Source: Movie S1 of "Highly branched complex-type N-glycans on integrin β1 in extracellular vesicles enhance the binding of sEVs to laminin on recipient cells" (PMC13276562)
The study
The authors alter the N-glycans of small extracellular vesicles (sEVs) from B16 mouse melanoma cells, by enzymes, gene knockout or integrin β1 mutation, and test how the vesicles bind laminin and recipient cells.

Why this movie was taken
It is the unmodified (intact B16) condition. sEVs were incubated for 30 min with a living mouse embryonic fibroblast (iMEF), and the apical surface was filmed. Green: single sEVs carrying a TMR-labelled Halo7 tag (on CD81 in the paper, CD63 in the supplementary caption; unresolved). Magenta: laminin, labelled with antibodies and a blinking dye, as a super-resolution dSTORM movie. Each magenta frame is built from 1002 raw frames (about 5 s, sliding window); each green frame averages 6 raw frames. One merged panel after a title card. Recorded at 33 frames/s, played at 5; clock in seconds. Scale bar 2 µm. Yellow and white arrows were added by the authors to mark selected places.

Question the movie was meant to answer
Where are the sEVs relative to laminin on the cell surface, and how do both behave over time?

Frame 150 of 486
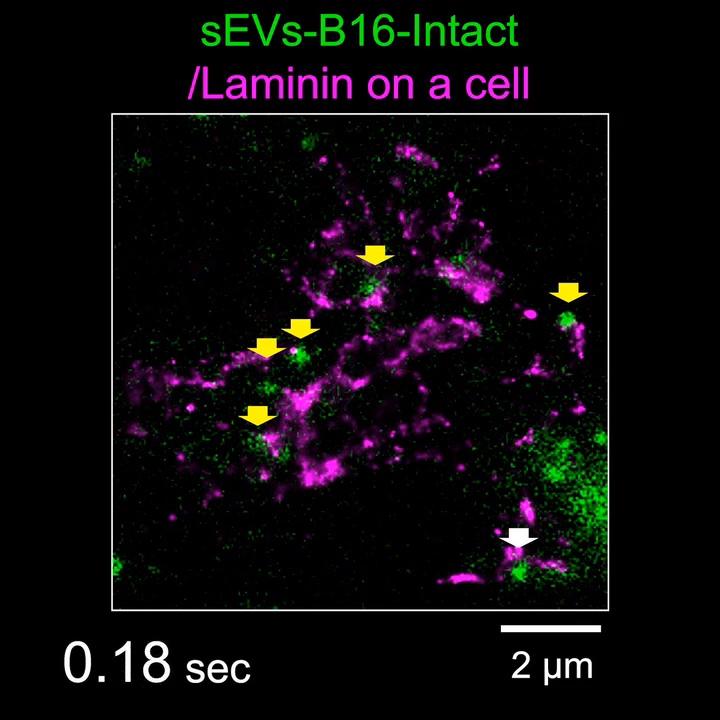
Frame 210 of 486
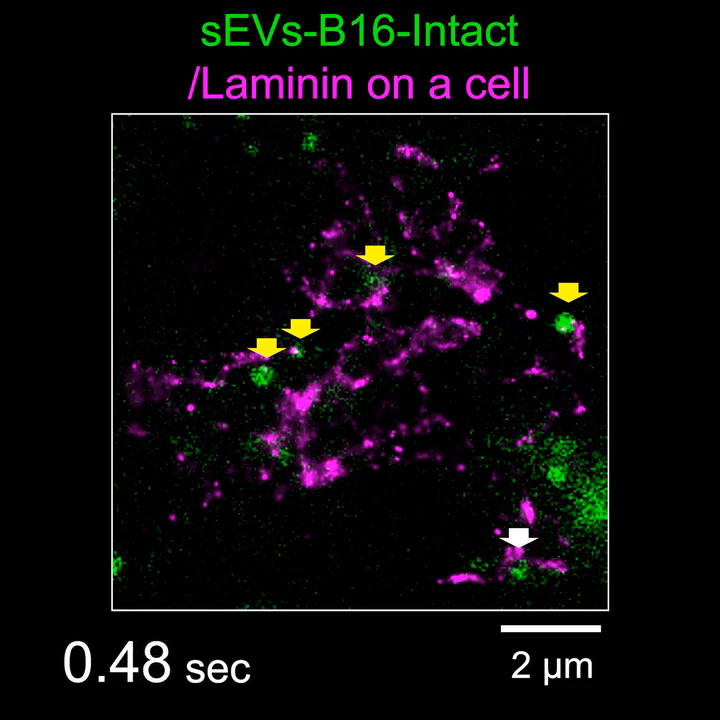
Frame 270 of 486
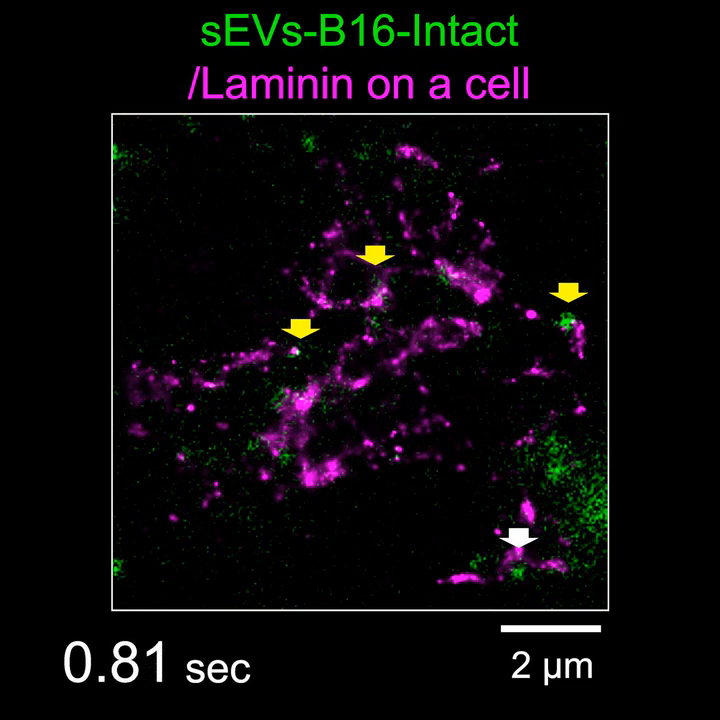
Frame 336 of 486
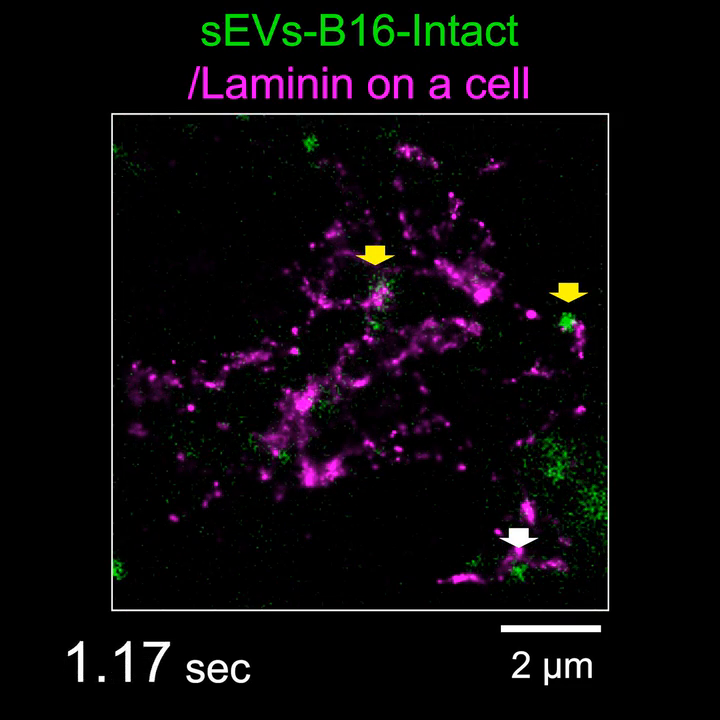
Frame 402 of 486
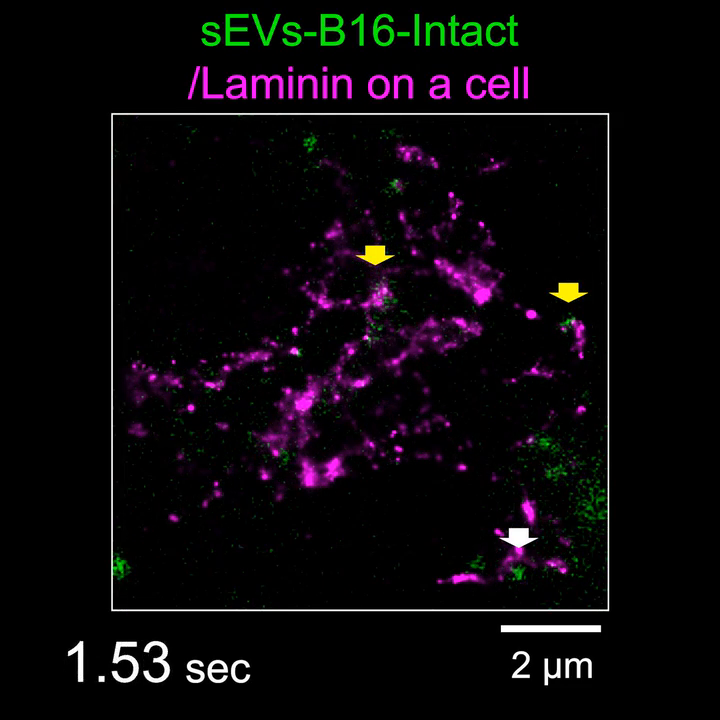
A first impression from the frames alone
Large one-image losses recur at laminin-associated vesicles and are not recorded at the long-lasting laminin-free ones. Seen: signal falls to about a third near 0.39 s (patch below the pair), by more than half at 0.51 s (long strand), completely just after 0.87 s (dense-patch tip) and to about a third at 1.35 s (short strand). None of these losses shows a clear sideways path, and laminin keeps its shape. The upper-edge and white-marked vesicles fluctuate but last to 2.01 s. Known: comparable vesicles carry about four or five tags on average (PMC11903687), so one bleaching event would usually remove about a fifth to a quarter of the signal. Losing most of it within 30 ms needs several dyes to fail together, few dyes at the start, or motion of the vesicle. Inference: a multi-bond laminin tether may fail cooperatively, letting the vesicle swing or leave out of focus in one step. Few sites and defocus keep this tentative.

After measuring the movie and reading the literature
Sudden vesicle dimming: dye loss is enough
Three of four marked vesicles near laminin really lose most of their light in about 30 milliseconds, but some vesicles away from laminin do too, and loss of one or a few dye molecules could explain it, though the movies cannot show the cause.

What decides the cause could not be tested: the files hold no raw 5 ms traces, no second dye, no depth and no vesicles fixed to glass.

Seen. Three of the four reported vesicles lose most of their green light between neighbouring images: patch 76 to 19, dense-patch tip 45 to 2, short strand 92 to 27. The long-strand loss is about 47%, and that vesicle was shifting at the time. Laminin stays unchanged and no skipped image falls inside a drop.

The contrast with laminin-free vesicles rests on two durable vesicles, one of them only 158 nm from laminin, while the 'long-strand' site is about 256 nm away. In Movie S1, 5 of 10 sites within 100 nm and 3 of 8 beyond it drop in one image. Over five movies the counts are 7 of 15 and 9 of 37. The off-laminin cases come from S1, S4 and S5; S2 and S3 have none by the strict test, although two S3 vesicles fade out within 2-3 images.

Some results favour a laminin link. Drops are more frequent near laminin at most cut-offs. At 150 nm it is 10 of 20 against 6 of 32 sites (p=0.03), and 0.77 against 0.19 events per second (p=0.008), permuting within movies. At 60 and 100 nm site counts do not differ clearly (p=0.42, 0.19), and looser criteria weaken the result. With many uncorrected tests this is a trend. It would not show that bonds broke.

Inferred. Dye loss is enough if the vesicles carry few bright dyes. Spots fade in all five movies. Bleaching of one or two dyes predicts a qualifying loss in 38% of S1 sites, and 8 of 18 were seen; four to five dyes predict only 16-20%. S3 and S5 show fewer losses than predicted, so the model is rough. The four-to-five average comes from other cells, and the last dye always removes all remaining light. The display hides dim signal and exaggerates the loss.

The short-strand vesicle fits worst: flat for 1.3 s, then about twice the flux loss of the tip or strand. Two dyes bleaching within 32-96 ms would happen in 2-6% of cases. Axial motion is a fair alternative. Flux losses vary from 9k to 42k, so no dye unit was established.

The paper's text, Figures 2-6 and the supplement contain no loss analysis that I found. Stepwise bleaching and blinking are well known; a virus study reads sudden drops as detachment, which is unsafe when dyes are few. Cooperative tether failure is not excluded, but nothing here specifically supports it.

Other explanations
1. Cooperative failure of a laminin tether, vesicle leaving focus: about 6%. For: drops are commoner near laminin at most cut-offs. Strict events per second of bright time, within/beyond 150 nm: 0.77 against 0.19, within-movie permutation p=0.008; sites 10/20 against 6/32, p=0.03. At 100 nm sites 7/15 against 9/37 (p=0.19), rate p=0.06; at 60 nm 3/8 against 13/44 (p=0.42), rate p=0.35. At 200 nm p=0.05/0.015; at 260 nm p=0.26/0.06. Looser step: sites never below p=0.148, rate p=0.022 at 150 nm only. A shorter-window test: lowest p=0.038 (rate, 60 nm). All uncorrected over 5 cut-offs, 3 criteria and 2 measures; the rates count repeat events from flickering sites. Against: 9/37 off-laminin sites drop too; no widening or shift precedes the patch, tip or short-strand drops. A near-laminin excess would not by itself show bond failure.
2. Axial motion or out-of-plane swing without bond failure: about 20%. For: upward one-image jumps and reappearance, the short-strand loss, the moving strand vesicle. No z data.
3. Whole-field focus jump, splice or arrow overlap: about 4%. Field mean falls 5-20% at the drops, partly from the drops themselves; no clock skip coincides; arrows masked.

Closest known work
Nearest for the likely cause: PMC9302895 (opened): bleaching and blinking of several fluorophores in one spot give step-like drops. Same kind of trace; not vesicles or laminin.
PMC11903687 (opened): same group, mean 4.2-4.8 tetraspanin-Halo7 per sEV by intensity fits, PC-3 cells; no step analysis in passages read.
PMC12042775 (opened): sEV binding to laminin by integrins and GM1; searched passages had no detachment steps.
PMC13507399 (opened): HPV16 on heparin, sudden drop read as detachment and slow decrease as bleaching, at 15 s frames; bonds modelled as independent.
Left as new: only an unproved excess of drops near laminin.

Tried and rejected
Splices, arrow overlap, magenta leak and a whole-field focus jump do not make the four drops. A clean single-dye flux unit was sought and not established (losses 9k-42k). An on/off laminin difference was tested with 5 cut-offs and 3 step criteria, with within-movie permutation: a trend, not robust. My earlier statement that off-laminin sites in 3 of 4 other movies pass the strict test was wrong: it is 2 of 4 (S4, S5). Lower-right haze and panel-border sites left out.

